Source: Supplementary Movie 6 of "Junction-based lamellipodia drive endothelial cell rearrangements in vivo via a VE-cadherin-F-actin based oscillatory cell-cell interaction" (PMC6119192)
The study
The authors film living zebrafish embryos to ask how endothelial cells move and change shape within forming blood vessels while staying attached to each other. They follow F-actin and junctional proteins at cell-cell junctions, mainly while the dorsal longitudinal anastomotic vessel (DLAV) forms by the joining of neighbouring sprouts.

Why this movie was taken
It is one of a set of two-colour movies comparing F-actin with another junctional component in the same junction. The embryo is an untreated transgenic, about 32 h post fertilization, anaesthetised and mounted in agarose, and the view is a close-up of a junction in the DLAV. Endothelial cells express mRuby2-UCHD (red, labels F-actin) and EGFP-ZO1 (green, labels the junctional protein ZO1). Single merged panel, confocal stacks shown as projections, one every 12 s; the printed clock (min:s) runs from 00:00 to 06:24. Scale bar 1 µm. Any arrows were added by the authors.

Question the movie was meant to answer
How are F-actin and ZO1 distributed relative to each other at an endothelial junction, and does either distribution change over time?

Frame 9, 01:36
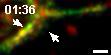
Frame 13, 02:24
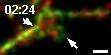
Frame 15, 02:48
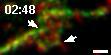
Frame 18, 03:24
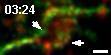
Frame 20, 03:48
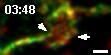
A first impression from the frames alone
One junction becomes two ZO1 lines with an F-actin sheet between them, then returns to nearly one line displaced forward. Seen: an F-actin-containing sheet leaves the ZO1 line from 01:24-01:36. Its front gains ZO1, and by 03:00 a nearly continuous second ZO1 rim joins the old line on both sides. The old line then moves forward without a clear break, and a single corner remains by 06:12 about two micrometres ahead of the original elbow. Inference: the cell makes a new adhesion ahead of the old one, then brings the old one up, like a ratchet. This would let cells slide over each other without ever detaching. It differs from a junction that is only pulled or only relaxed, because both contacts coexist for minutes.

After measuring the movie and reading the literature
Vessel cells build a second junction ahead
In one filmed junction between two blood-vessel cells, a flap pushes out, a second junction line appears at its front, and the old line moves up until the two nearly coincide, which is what the source paper itself reports.

The mechanism cannot be tested here: this movie has no VE-cadherin label, no depth and no force measurement. What can be tested is the geometry, in one event at one junction.

Endothelial cells in the forming DLAV slide over one another while staying joined. The first reader saw one ZO1 line become two with an F-actin sheet between, then return to nearly one line further ahead. The geometry holds. Using the same peak test in four row bands, two ZO1 lines appear in 0-2 of 8 frames before the flap and in 9-11 of 11 frames from 01:48 to 03:48. They are about 1 µm apart at first and 2 µm at 03:00, with F-actin label filling the ZO1-poor gap. The front then stalls while the rear line advances, about 2.2 µm in all. Drift cannot open and close a gap within one image, and saturation is negligible.

Several measurements narrow the account. The return to one line is brief and uneven: all four bands are single only in frames 27, 29 and 32, lower bands still show two peaks in 5 and 7 of the last 10 frames, and the line is double again there in the final frame. The old line loses more than half its ZO1 peak on the way, so pulling cannot be separated from progressive rebuilding. Front ZO1 appears about as early as the actin at a low threshold, yet trails it in some frames at a high one.

No other available movie pairs ZO1 with F-actin, so I have no independent repeat. VE-cadherin lies in comparable protrusions in two of four opened movies, which supports an adhesive flap only by analogy.

The best explanation is a junction-based lamellipodium. Seen: protrusion, second ZO1 line, approach of the first. Untested here: adhesion at the front, pulling, and the ratchet as a cause of sliding; the interpretation is therefore only partly supported by this movie. A tilted single junction is unlikely but not excluded without depth.

The source paper reports it in full. Fig. 5d is this very sequence, with similar observations stated in nine movies; the text says the proximal junction is 'actually pulled forward and eventually merges'; Fig. 8 draws the ratchet. Its Rac1 inhibitor result goes against the reader's prediction: distal ZO1 junctions still form, although elongation fails. The nearest outside work, JAIL in PMC5738342, differs in starting where VE-cadherin is reduced.

Verdict: real, ordinary for this paper, and its own central finding. All that is added is a position trace.

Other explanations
1. One tilted junction whose two edges project separately (about 7%). For: maximum projections were used. Against: lines move independently and UCHD fills the gap. Untested in 3D.
2. Old line progressively disassembled and rebuilt ahead (about 40%, compatible with the main scheme, rival only to 'pulled'). For: rear peak drops to under half by frame 19. Against: a rear peak is found in every frame 10-32 in at least one band.
3. Front ZO1 is a membrane-edge or cytoplasmic pool, or red bleed-through, not a junction (about 10%). For: dim and as early as the actin. Against: ZO1 is low where UCHD is high (18 versus 51-53, frame 16), which argues against bleed-through; a membrane-edge pool is not excluded.
4. Drift (under 3%): the relative gap opens and closes.

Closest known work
PMC6119192 (source; passages and figures opened): same event, same interpretation. Left as new here: only a position trace of the two ZO1 lines. Nearest outside paper, PMC5738342 (opened at passages): JAIL in cultured HUVEC and retina, actin flaps that overlap the neighbour, form new VE-cadherin adhesion and add plaques to the contact on retraction. Same: flap creates new adhesion. Differs: starts where VE-cadherin is locally reduced; no travelling ZO1 double line in the passages read. PMC7815704 and PMC7411154: seen in search only, not opened.

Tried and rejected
Drift: rejected by the rear-front gap. Fixed-landmark registration: not possible, the thin arm moves and leaves the field. Bleed-through: unlikely (ZO1-poor, UCHD-rich gap). Late 'rear' picks at x=29-46 in a check were not the bend line; replaced by a check. 'F-actin clearly precedes ZO1 at the edge': threshold-dependent, undecided. Latrunculin Movie 9: nothing decisive.

